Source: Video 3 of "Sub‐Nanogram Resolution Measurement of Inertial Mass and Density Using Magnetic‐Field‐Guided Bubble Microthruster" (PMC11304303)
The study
The authors build a "bubble microthruster": a hollow glass microsphere half-coated with nickel and platinum, steered by a magnetic field, that grows a microbubble in hydrogen peroxide solution. The bubble's collapse acts on a nearby particle, whose motion is used to work out its mass and density.

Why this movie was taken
It applies the method to a biological particle. The targets are ICR mouse embryos (E3.75-E4.0, about 75 µm across), fixed in 4% PFA, so not living, in peroxide solution with 10 wt% sucrose, close to the air-liquid surface. For embryos the coated microspheres are about 35-40 µm across and the bubble about 313 µm. Views are from below on an inverted microscope, in greyscale with no fluorescent marker, filmed with an ultra-high-speed camera. Two panels are side by side; the paper does not say how they differ, and they may be separate recordings. Scale bars 50 µm. No clock is printed; the frame rate for this movie is not given (up to 450 000 per second in the study), and many frames are repeats.

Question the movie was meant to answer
How does an embryo respond, if at all, when the nearby bubble collapses, and what else changes in the field?

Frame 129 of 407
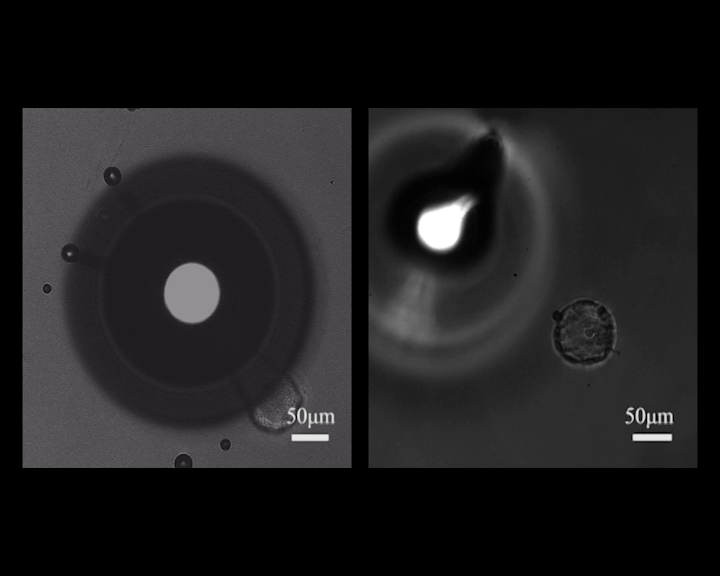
The embryos here are fixed mouse blastocyst-stage embryos, so any response to the bubble will be passive mechanics. In life at E3.75-E4.0, an epithelial trophectoderm pumps fluid into a blastocoel and encloses the inner cell mass. Paraformaldehyde has crosslinked their proteins, stopping pumping and contractility and probably stiffening the cells. Platinum on a microsphere splits peroxide into water and oxygen, and the oxygen feeds a bubble. Its collapse should drive a brief flow that moves the embryo, whose inertia and drag then set how it speeds up and slows. The experiment tests whether that motion can report mass and density, and lets us see whether the embryo deforms.

In the left panel, the bubble appears intact, with a smooth round outline about 330-350 µm wide, and the embryo lies at its rim, partly obscured by its shadow. The small round bodies nearby could be microspheres or minor bubbles. In the right panel, the embryo is separate from the bubble, about 80 µm wide, roughly round and granular inside, with a small dark body at its edge; I cannot distinguish inner cell mass from cavity. Up to frame 128 the bubble beside it is intact and round, with a small bright-ringed body at its rim that is probably the coated microsphere. At 129 the bubble is drawn into a teardrop whose tip sits on that body, so its collapse has begun and is lopsided, perhaps because the gas stays pinned there. The embryo shifts by no more than about 1 µm.

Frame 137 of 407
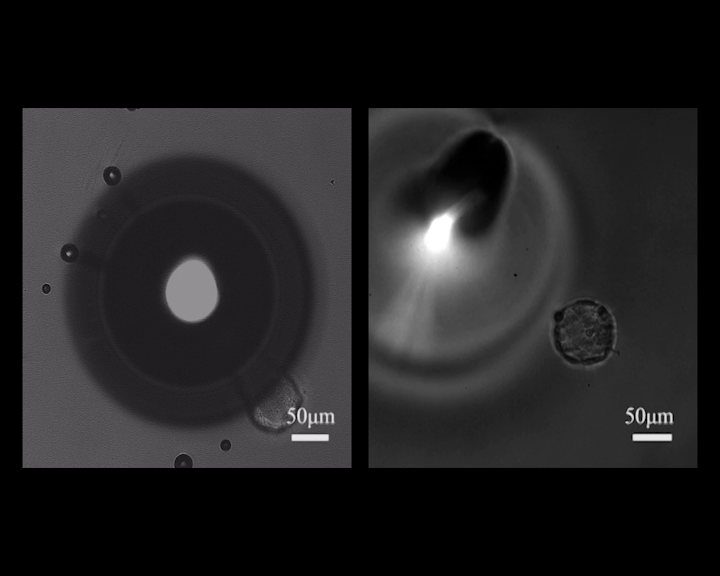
Both bubbles are now changing shape, while the fixed embryos have barely responded. In the left panel, the bubble's outer outline holds, but the light passing through its centre goes from nearly round to egg-shaped. One of its curved surfaces is therefore deforming, perhaps as the thin film near the air-liquid surface begins to fail. In the right panel, the dark gas-liquid shape shrinks and retracts away from the embryo, strengthening the earlier reading of collapse. The surrounding rings spread outward by about 30 µm and reach the embryo's near side.

Those rings are probably capillary ripples on the free surface; a sound-speed shock would cross the field within one frame interval. The embryo keeps its round outline, granular interior and position, and the small body at its edge shifts by only a micrometre or two, if at all. So the liquid has rearranged before the embryo has measurably moved, plausibly because little momentum has yet reached it.

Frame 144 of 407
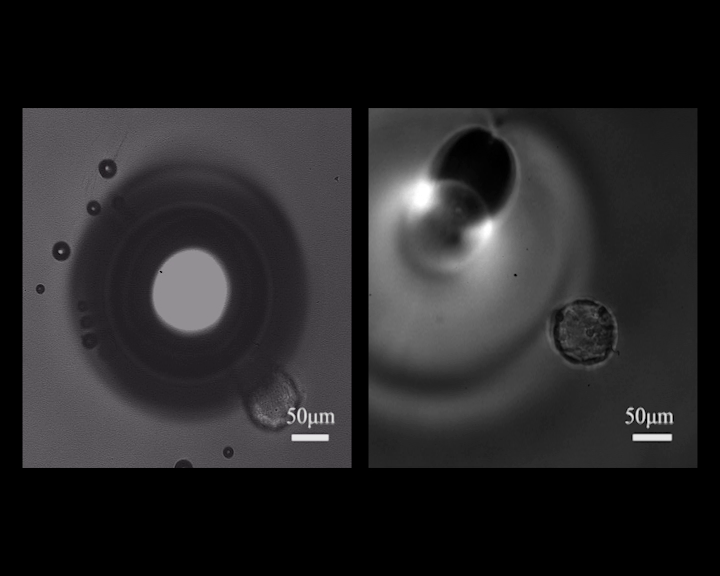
The collapsing bubble now begins to move one fixed embryo, drawing it inward. In the left panel, the bubble's outline contracts by about 15 µm across, and the embryo at its rim shifts some 4 µm toward the bubble with no clear change of shape. Liquid filling the shrinking cavity probably carries it passively. The small round bodies instead move outward by about 5–10 µm, and more emerge from the bubble's shadow. They may ride the free surface, driven by a retracting film, while the embryo sits deeper in the inflow. The widening bright centre fits that film opening, but could also reflect changing curvature.

In the right panel, the gas cavity becomes a compact oval with one end still on the probable microsphere's site, and a new ring about 100 µm wide appears beside it, perhaps a second ripple or a rebound. The embryo stays in place and round; its bubble-facing edge darkens and its small edge body blurs, probably because ripples refract the light there.

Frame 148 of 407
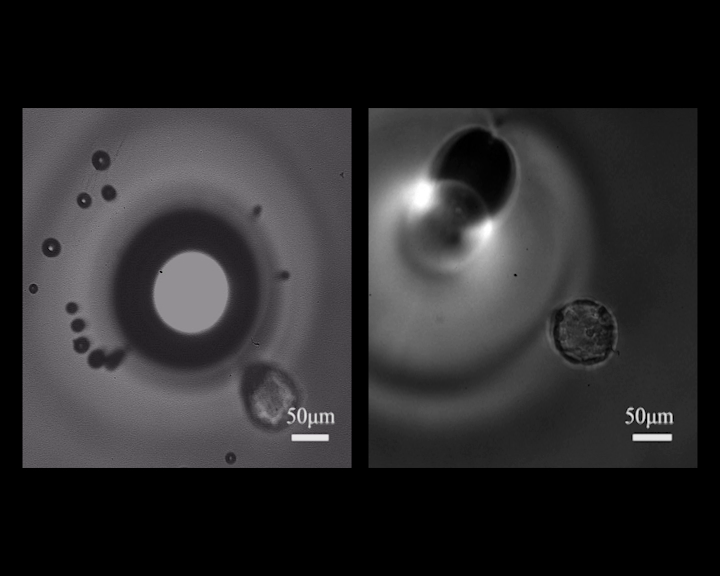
The collapse has entered its fast phase in the left panel, yet the fixed embryo takes up little of the motion. The bubble's dark outline shrinks from about 320 to 195 µm across, mostly in one abrupt step, and broad rings spread beyond it, probably capillary ripples. Part of that shrinkage may be loss of the refracting meniscus rather than of gas.

Over the same interval the embryo moves at most about 5 µm further toward the bubble, while the small round bodies travel roughly 5–11 µm outward. This supports surface and deeper liquid flowing in opposite directions. With its shadow gone, the embryo looks elongated toward the bubble, with a dark cap on that side. The cap could be a stretched edge, but that side was hidden before and light is bending there, so deformation is unproven.

The bright centre stays near 100 by 110 µm, weakening my earlier reading of a widening film opening. The right panel is unchanged, consistent with a held frame.

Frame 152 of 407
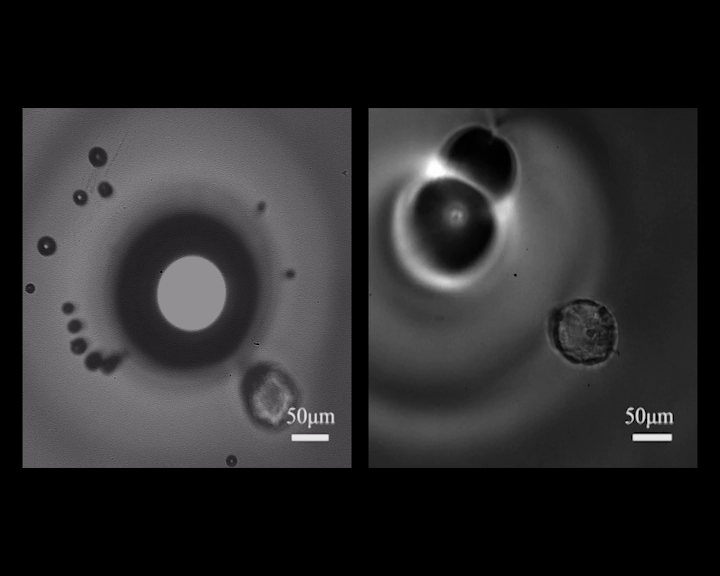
The collapse now rearranges the gas-liquid interface faster than either fixed embryo moves. In the right panel, the faint ring beside the gas cavity becomes a sharply bounded dark body, about 105 by 120 µm, with a bright centre, while the oval cavity shortens from about 125 to 100 µm. That makes a second ripple an unlikely reading of the ring. The new body is more probably a rebounding or daughter gas pocket, or a deep dimple in the free surface; transfer of gas from the oval is possible but unproven. The outer ripples spread about 20 µm further past the embryo, yet it stays in place and round, so their passage delivers no visible push.

In the left panel, the bright centre narrows by about 10 µm while the dark outline barely changes. The small round bodies keep moving 4–7 µm outward, but the embryo's inward drift has stalled, probably because the inflow has weakened and drag has stopped it. Its core looks smaller without a matching outline change, which suggests refraction rather than compression.

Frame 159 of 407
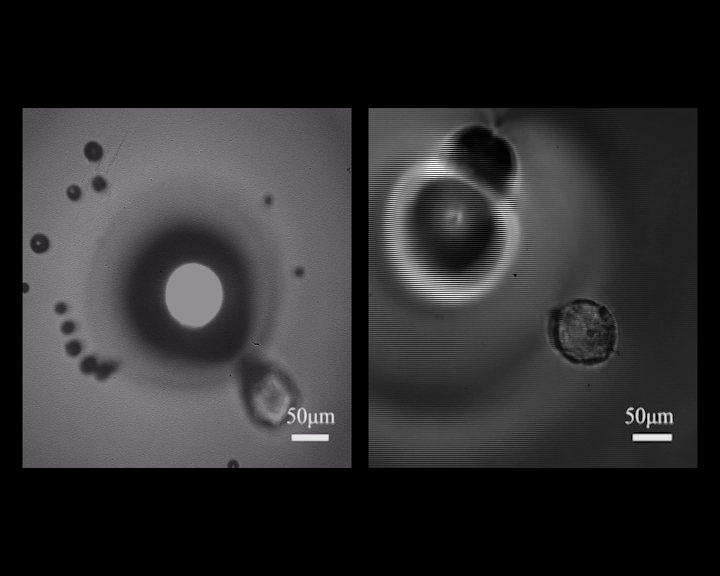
The shrinking bubble now seems to pull on the near side of the left panel's fixed embryo without dragging the whole embryo along. The bubble's dark outline contracts from about 195 to 165 µm and its bright centre from about 95 to 80 µm, gradually rather than in a jump. Its embryo-facing side lags as a blunt corner, while the embryo's dark cap tapers some 15–20 µm toward that corner. The embryo's granular core stays put. Inflow or a gas-liquid interface pinned on the embryo could be stretching its outer layer, which strengthens the case for deformation; a curved meniscus refracting light around an unstretched embryo could look the same. The small round bodies drift steadily outward by another 7–11 µm.

In the right panel, the bright ring around the newer dark body widens by roughly 30 µm, in a frame that blends two moments. This probably marks another surface ripple leaving the interface. The embryo there remains round and stationary.

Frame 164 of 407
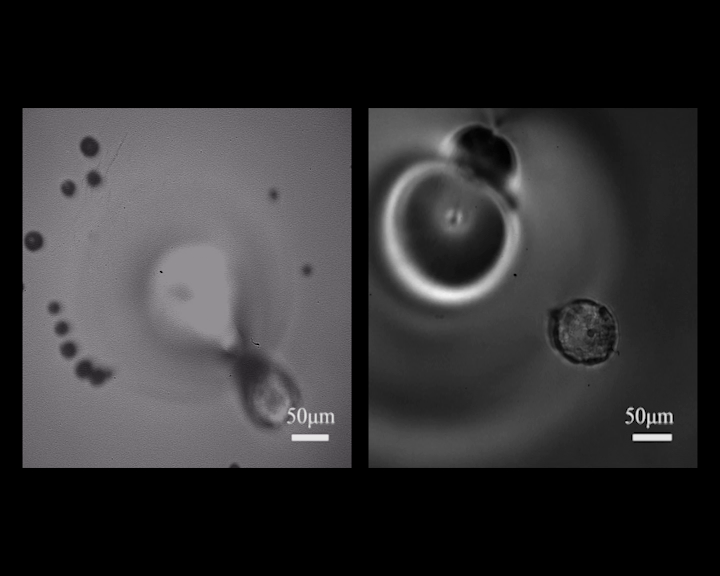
The left bubble's curved gas wall has largely flattened or vanished, apparently leaving a liquid surface anchored on the fixed embryo. The dark surround, which steep curvature makes by bending light away, fades almost completely. A pale patch appears in the embryo-facing corner, then the bright centre becomes a teardrop over 100 µm long, its tip meeting a dark neck at the embryo. This favours a pinned interface over simple inflow. It also makes the tapered cap more likely to be a meniscus than stretched trophectoderm, weakening my earlier case for deformation. The embryo's granular core stops its inward drift and edges outward by 1-2 µm, while the small round bodies drift outward another 6–12 µm. The brightening centre shows its size cannot be read as bubble size.

In the right panel, the newer dark body widens to about 145 µm, then holds, while the oval's border facing it becomes ragged. The two may be joining, or a surface dimple may be spreading. The embryo remains round and unmoved.

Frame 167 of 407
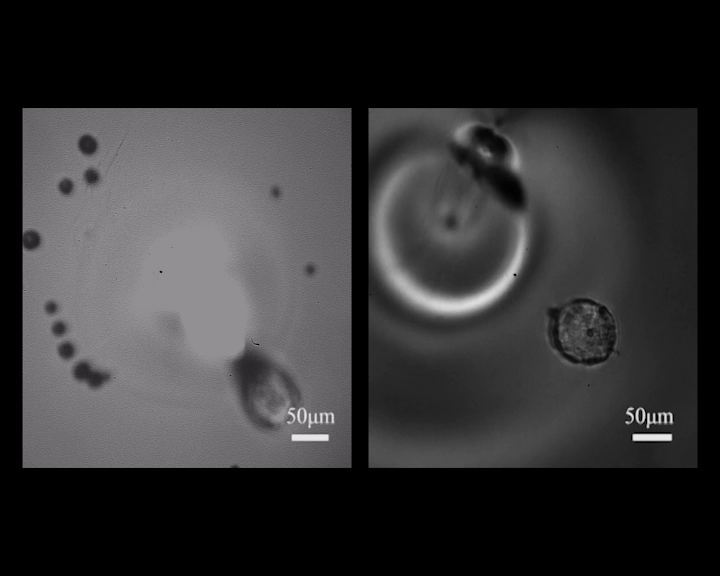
The left panel's fixed embryo has begun to move away from the bubble site just as the gas-liquid surface there flattens. Its granular core shifts outward by about 1.4 µm, the first clear reversal of its earlier inward drift. The bright area widens and the dark wings of the neck disappear, suggesting further flattening of the interface. The embryo's tapered cap persists with a blunter tip, so either a small pinned meniscus or a stretched outer layer remains possible, but the interface is not holding the embryo in place. The small round bodies drift outward another 3–5 µm.

In the right panel, the bright ring spreads from about 175 to 200 µm across, while the dark area inside it fades and its centre becomes diffuse. That fits a surface dimple flattening as a capillary wave leaves it, so my earlier idea of a rebounding gas pocket now looks less likely. The oval cavity breaks up and a bright spot appears inside it, close to where the bright-ringed body sat before the collapse, so the microsphere is probably coming back into view. A dark lobe beside it could be leftover gas, a meniscus or a second body. The embryo stays round and shifts by no more than about 2 µm.

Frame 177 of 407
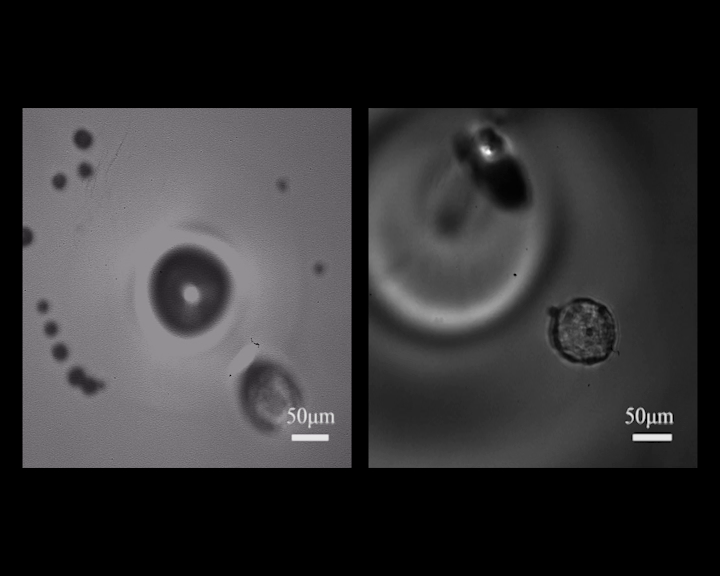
The left panel's fixed embryo is released from the surface and keeps moving away, while the liquid surface steepens again instead of simply relaxing. A small dark wedge appears near the old bubble centre and then abruptly gives way to a dark ring about 110 µm across, with a bright core and a faint halo. Converging flow has probably overshot and raised a hump or jet, as when bubbles burst at free surfaces, but a dimple or rebounding gas pocket could look similar.

Meanwhile, the embryo's tapered cap disappears and its near edge draws back by about 10 µm, leaving a rounder outline behind a pale strip. Its granular core moves outward by 4-5 µm in equal steps, so roughly half of that retreat is the whole embryo moving. A pinned meniscus probably let go for the rest; elastic recoil of stretched trophectoderm remains possible. The outward motion began before the dark ring formed, so the hump or jet did not start it. The small round bodies move outward another 10–13 µm.

In the right panel, the ring spreads about 20 µm further and dims, consistent with a dissipating capillary wave, and the dark lobe thickens. The embryo stays round and moves less than 1 µm.

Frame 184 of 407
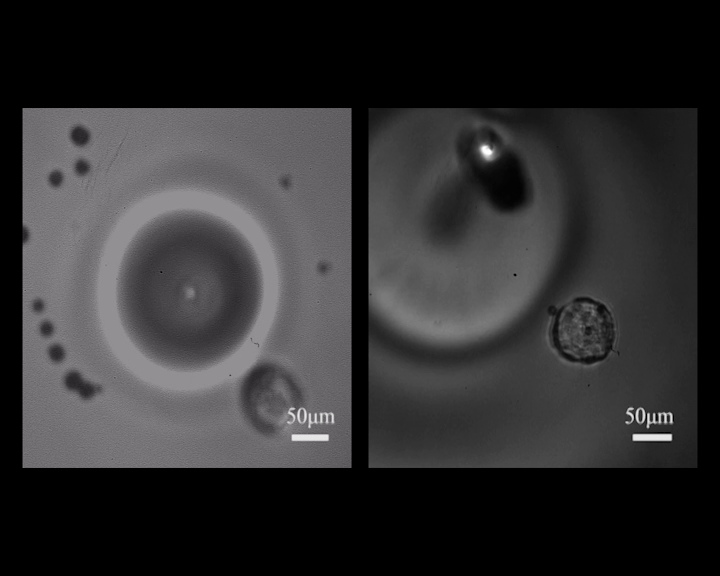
The left panel's liquid surface now appears to release its steep central shape as an outgoing wave, while the fixed embryo carries on outward at its earlier pace. The dark ring widens from about 110 to 200 µm across in two similar steps, while its interior lightens, its bright core shrinks and its halo spreads to the embryo's near edge. Spreading while fading fits a hump or dimple flattening into a capillary wave, so a rebounding gas pocket now looks less likely.

The embryo's granular core advances about 3 µm and its near edge retreats by no more than about 5 µm, so the embryo moves mostly as one piece. It does not speed up as the halo arrives. The tapered cap does not return, so the interface has probably not re-pinned. The small round bodies keep drifting outward by 5–7 µm without a visible surge, suggesting that they ride a sustained surface flow, not this wave alone.

In the right panel, the ring spreads about another 20 µm toward the embryo. Its small edge body now stands clear of the outline on the bubble-facing side. It has been drawn toward the old bubble site ahead of the embryo, which itself shifts only about 1 µm that way, so the two are loosely joined at most.

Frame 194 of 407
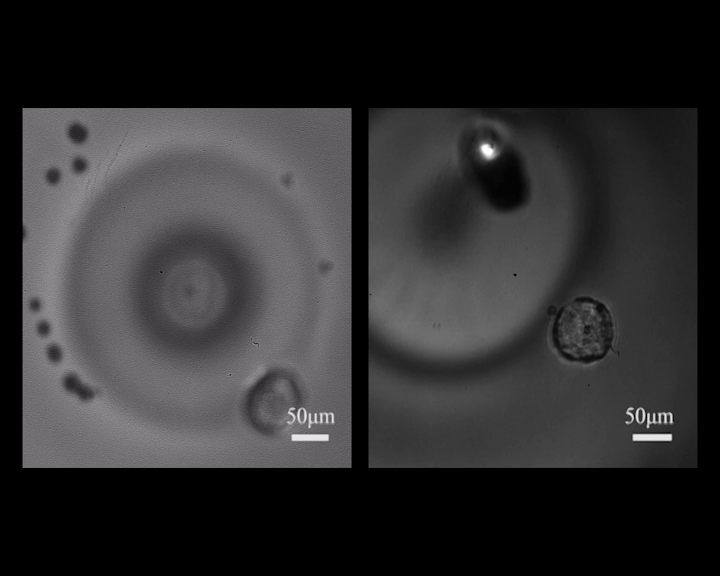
The left panel's surface now sheds its steep shape as a wave that sweeps past the fixed embryo. The wavefront fades as it widens from about 200 µm to roughly 340 µm across, mostly early in the interval. A dark annulus about 170 µm wide stays behind and holds nearly steady, with a pale centre. The bulk liquid probably still maintains a broad hump or dimple, although a trailing ripple is possible.

As the front crosses it, the embryo looks smaller and rounder. Its near edge retreats about 10 µm behind a bright crescent, while its far edge and granular core shift only a few micrometres. Loss of refractive stretching explains this better than compression of the crosslinked tissue. It also makes some of the earlier elongation look optical. The small round bodies drift outward 3–5 µm, without a surge.

In the right panel, the ring spreads 15–20 µm and its dark front touches the embryo, which stays round and moves only 1-2 µm toward the old bubble site. Its edge body remains apart on that side. The diffuse dark smear at the old bubble centre pales and spreads, as a relaxing surface would, but the dark oval beside the bright-cored body keeps its edge and darkness, so it is an object or trapped gas rather than a wave.

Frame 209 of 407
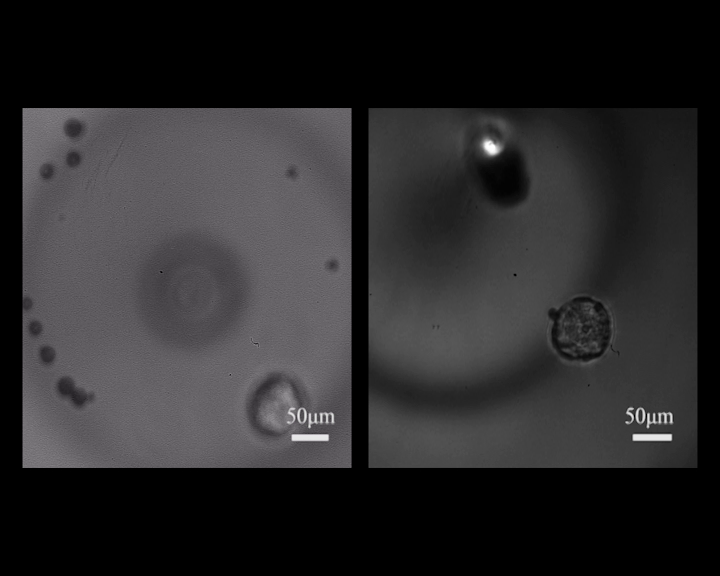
Surface waves have now passed both fixed embryos, and neither surges with them, but slow liquid motion is carrying each in a different direction. In the left panel, the wavefront widens from about 340 µm to beyond 440 µm, leaving most of the field. The central annulus fades in place and narrows to about 150 µm instead of travelling outward, so it is probably a relaxing hump or dimple rather than a trailing ripple. The embryo drifts a further 4–8 µm away from the centre, with the range reflecting light that is still changing across it. Its granular core brightens behind the wave, which fits changing refraction better than any change in crosslinked tissue. The small round bodies move outward 7–14 µm on both sides of the centre, as expected of riders on a radial surface flow that outlasts the wave.

In the right panel, the ring spreads about 40 µm across the embryo, which stays round but moves about 3 µm toward the old bubble site. This is its clearest shift so far, and it follows the direction its edge body took earlier. The edge body meanwhile moves back, and the two come together again. Inflow refilling the collapsed region could draw both in, the lighter body first.

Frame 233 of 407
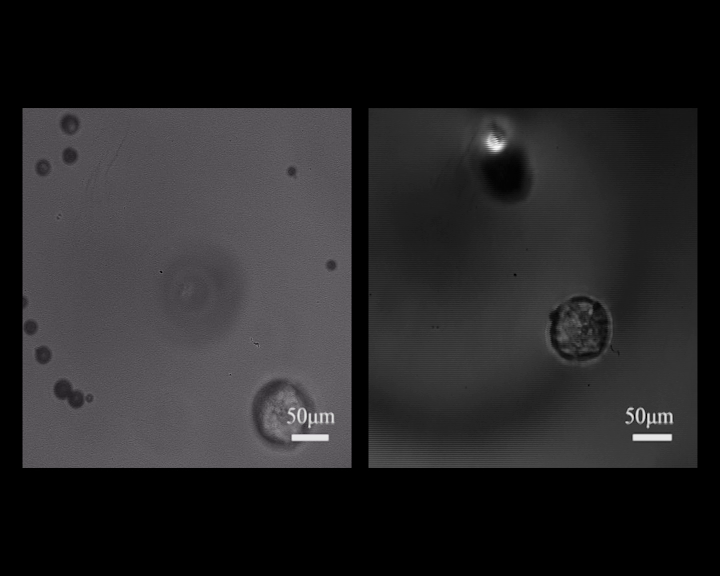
The left panel's fixed embryo keeps moving outward after the main wave has passed. It drifts steadily about 10 µm away from the old bubble centre, much the pace it had before the wave reached it, probably because slower bulk flow, rather than the wavefront, carries it. Residual embryo momentum should be damped quickly by viscosity, but the two cannot be separated without a clock. The central annulus fades and narrows from about 150 to 115-125 µm as the surface levels, and the embryo regains a rounder outline with a more even dark rim. This supports refraction behind its earlier distortion. Small bodies on the side away from the embryo travel another 2-9 µm outward, but those on the embryo's side move 1-2 µm at most, so my radial surface flow is now too simple.

In the right panel, the ring spreads about 25-30 µm and nearly fades. The embryo stays round and moves another 2-3 µm toward the old bubble site, in a frame that blends two moments. Its edge body slides back across its rim and merges into the outline. Slow inflow fits the embryo's motion; the edge body's path differs, so it is probably sliding over the embryo or the embryo is rolling slightly.

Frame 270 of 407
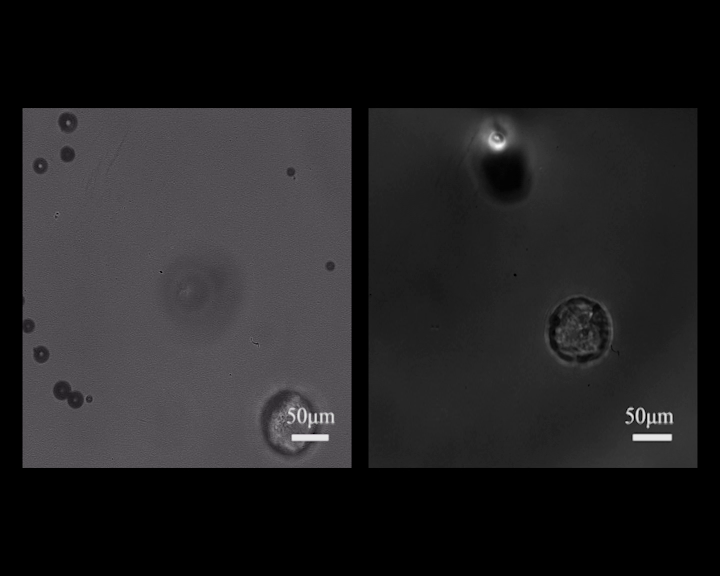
The left panel's fixed embryo continues to coast away from the old bubble site, drifting another 16-18 µm in small, similar steps while keeping its outline and granular core. Its steady movement long after the wave left still fits passive carriage by slower bulk flow. The small round bodies have almost stopped: those opposite the embryo move 2-5 µm outward, while those on the other side edge 1-2 µm inward. The embryo is therefore probably at a different depth or in a local current.

The central annulus now holds at about 110 µm and does not move with the flow, so my reading of a relaxing hump looks less secure; an out-of-focus fixed feature is also possible.

In the right panel, the last ring leaves the field and the surface levels. The embryo stops approaching the old bubble site and turns back by about 2 µm, so the slow flow around it has probably reversed. The dark oval also persists, a little smaller. The bright core beside it sharpens into a small ring that matches the body seen at the bubble's rim before the collapse, within a few micrometres of its old place. It is probably the microsphere, which the gas had hidden and then left behind; the oval could be residual gas or a second coated body.

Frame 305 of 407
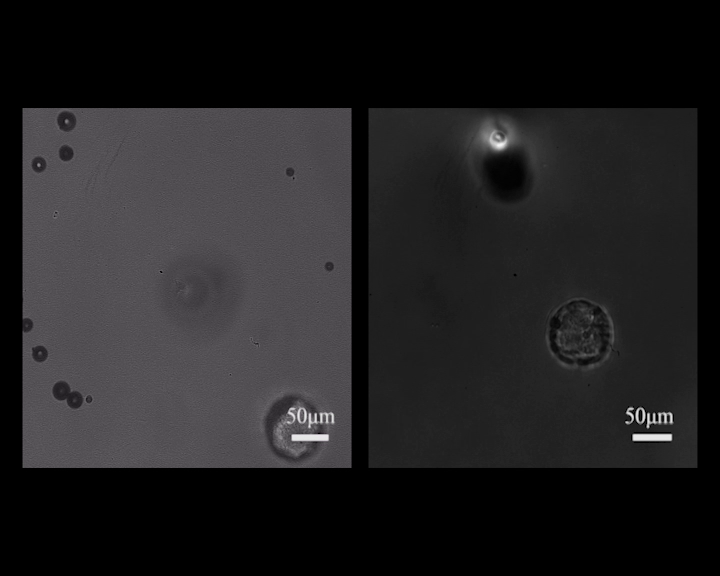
The left panel's fixed embryo is losing speed. It drifts only about 8-10 µm further from the old bubble site, roughly half its advance over the previous, similarly long interval, with no visible change of shape. This supports passive carriage by a bulk flow that viscosity is now damping, although playback speed may not be constant. The small round bodies opposite the embryo still creep up to 2 µm outward, while those on the other side edge about 1 µm inward, so the weak flow crosses the old bubble site rather than radiating from it. The central annulus stays put at about 110 µm, further weakening my relaxing-hump reading.

In the right panel, the embryo makes a small but steady shift of about 3-4 µm away from the dark oval, continuing its reversal, while nearby specks stay fixed. Its dark rim and granular interior keep their arrangement, so it moves as a nearly rigid body. The oval and its bright ring move about 2 µm, not in the embryo's direction, perhaps carried by residual flow. Neither embryo shows lasting deformation here.

